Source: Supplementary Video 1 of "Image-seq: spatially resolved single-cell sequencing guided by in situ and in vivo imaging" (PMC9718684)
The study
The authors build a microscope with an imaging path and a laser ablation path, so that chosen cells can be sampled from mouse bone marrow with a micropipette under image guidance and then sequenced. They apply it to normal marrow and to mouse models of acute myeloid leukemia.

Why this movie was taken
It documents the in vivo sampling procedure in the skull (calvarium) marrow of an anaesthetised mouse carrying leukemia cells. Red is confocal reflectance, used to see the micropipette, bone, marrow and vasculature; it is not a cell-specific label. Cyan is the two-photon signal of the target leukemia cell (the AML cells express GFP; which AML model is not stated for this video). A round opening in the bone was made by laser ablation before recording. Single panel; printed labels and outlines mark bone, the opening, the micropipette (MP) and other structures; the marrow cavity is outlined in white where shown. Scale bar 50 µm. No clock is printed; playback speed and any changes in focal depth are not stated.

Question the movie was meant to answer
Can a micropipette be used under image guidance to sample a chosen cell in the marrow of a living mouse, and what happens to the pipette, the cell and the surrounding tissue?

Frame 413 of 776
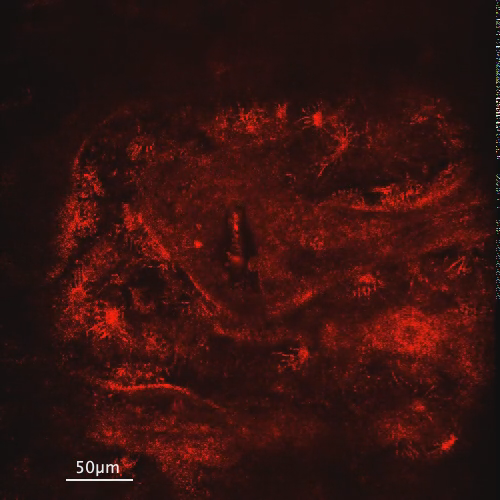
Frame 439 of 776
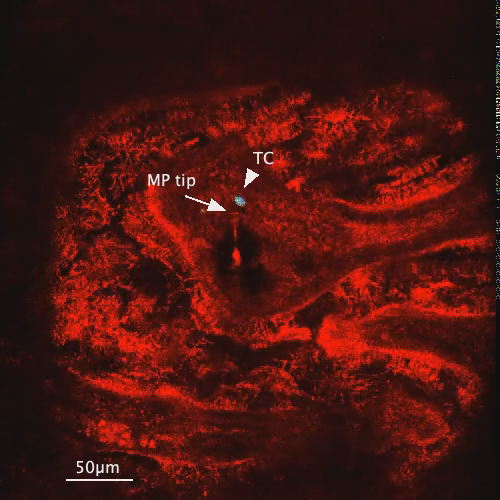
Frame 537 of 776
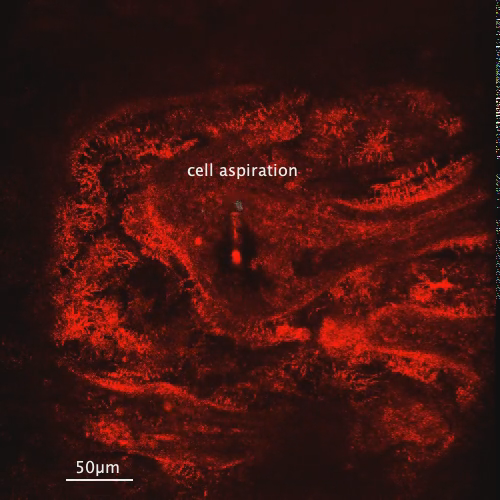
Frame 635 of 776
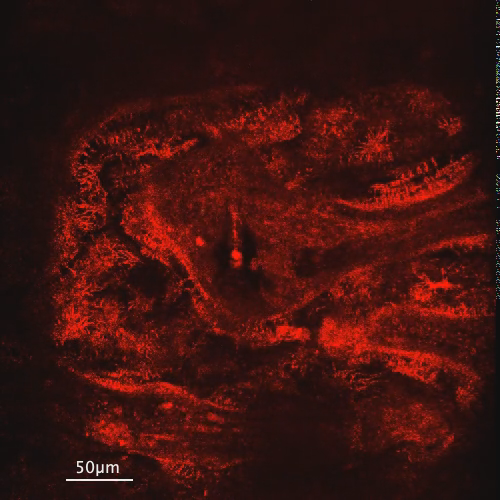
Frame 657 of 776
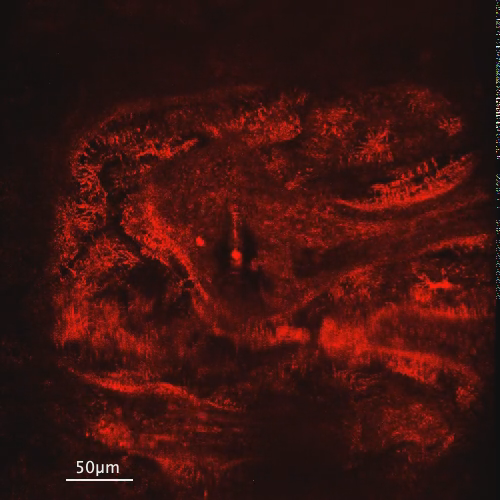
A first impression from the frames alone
Leukemia cell creeps under suction and is then lost abruptly, like tethered or caged material yielding. Seen: the cell holds its site at 509, is displaced slightly toward the tip by 531, and is dim and closer at 537. It is absent at 553 (by 539 in my denser notes) while cavity walls and the nearby reflective spot stay matched. Marrow within about 30 µm moves less than 1 µm. Inference: the cell is held by adhesion, matrix or crowding until a threshold is passed, so aspiration may double as an in vivo test of niche retention strength. A slow pressure ramp, a partial clog or cell stiffness could give the same curve.

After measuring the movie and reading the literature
Leukemia cell creeps towards pipette, then vanishes
In one movie, one leukemia cell in living mouse marrow slid about two micrometres towards a suction pipette and then vanished from view, but nearby marrow began to move at about the same time, so the movie gives no evidence that the cell was held by a tether that snapped.

This rests on one cell in one movie. Suction pressure, depth and replicate cells, which the claim needs, are not available, so no threshold can be measured.

The description is right. A cyan leukemia cell sits still about 10 µm from the pipette tip (SD 0.14 µm, frames 477-513). From about 519 it slides towards the tip, some 2.3 µm by 535 and 3.6 µm by 537, where it is dim; at 539 it is gone. Bone and the nearby reflective spot do not shift. The cell also brightens before it goes, so some of the change is probably axial (inference).

The tether inference leaned on still marrow. The marrow is not still. With the cell masked, marrow 8-14 µm from the tip moves 0.07 µm inward in the average starting at 517, 0.45 at 521 and about 0.6 at 529-533, fading to about 0.1 µm beyond 35 µm. The method gives nearly zero on still frames, recovers an injected field, and is not fooled by moving the cell alone. Cell and marrow start within about two frames of each other. The pipette bore fills through the creep, and motion deeper inside jumps at 539, as the cell is lost. A hand-turned air syringe, the device described, could produce such a rise in flow.

Not everything agrees with simple bulk flow. A converging 3D flow scaled to the cell predicts marrow movement from 14 to 50 µm fairly well, but in the nearest ring it predicts 1.47 µm and 0.63 was seen. Near marrow reaches three quarters of its movement by 525, when the cell has made 40%; then the marrow slows while the cell accelerates. Marrow behind the cell barely follows, and the right side moves more than the left. The cell thus slips past its neighbours. Position on the pipette axis, replaced texture, local yielding of marrow, or some holding of the cell could each explain this; the movie does not say which.

The other two movies show bulk marrow streaming in but have no isolated target. The paper shows about 100 neighbours in the sample and holes after larger extractions, and makes no retention claim in what I read. The nearest known work measures detachment pressure in vitro; embryo micro-aspiration shows smooth creep under controlled pressure.

Seen: creep, abrupt loss, marrow movement and slip. Inferred: rising suction as the cause, about 65%. A single-cell retention threshold is not supported, but not excluded: about 12%.

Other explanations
1. Cell held by adhesion or crowding until a threshold (about 12%). For: it lags marrow at 525, slips past it and is lost abruptly. Against: cell and marrow start together, movement is continuous with no seen hold under proven suction, and flow inside the pipette jumps at the same time as loss.
2. Marrow as a packed soft material that deforms, then yields locally (about 15%). For: marrow moves early then plateaus, texture within about 15 µm collapses. Against: needs pressure to tell it from a ramp.
3. Partial clog clearing (about 8%). For: the jump at 539. Against: filling is gradual before it.
4. Focus change or frame averaging as the sole cause: unlikely, as bone is fixed and marrow converges, but it may shape the dim frame 537.

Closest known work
Nearest, opened in part: PMC5380331, critical pressure to detach human HSCs and AML blasts from SDF1α or N-cadherin membranes by laser pressure waves. Same idea of retention strength; in vitro, calibrated, many cells. What would be left as new is an in vivo suction version, which this movie does not deliver.
PMC9718684 (opened): same movie; reports the aspiration, not the motion.
PMC12996985 (opened in part): FluidFM protocol for detaching single cells from a cell layer; in vitro.
PMC3011006 (opened in part): micro-aspiration of Xenopus gastrula tissue with controlled pressure; smooth power-law creep, and pressure history recoverable from displacement. Differs in organism and scale.
PMC12422286 (abstract only): marrow elasticity ex vivo.

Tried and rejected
First centroid window missed the cell; discarded. Search for cyan signal beside the shaft as the cell in the bore: flat. Model fits do not separate ramped sink from quadratic. A 2D sink overpredicts at every ring, 1.70/1.08/0.80/0.60/0.43 against 0.63/0.56/0.37/0.29/0.09 µm. Patch tracking shows inward movement on both sides but smaller than optical flow (0.20 and 0.24 µm at 533). The innermost ring falls to 0.10 µm at 537, probably because texture is replaced there, so it was not used after 535. My earlier statement that cell and marrow simply move together was too strong and is withdrawn.

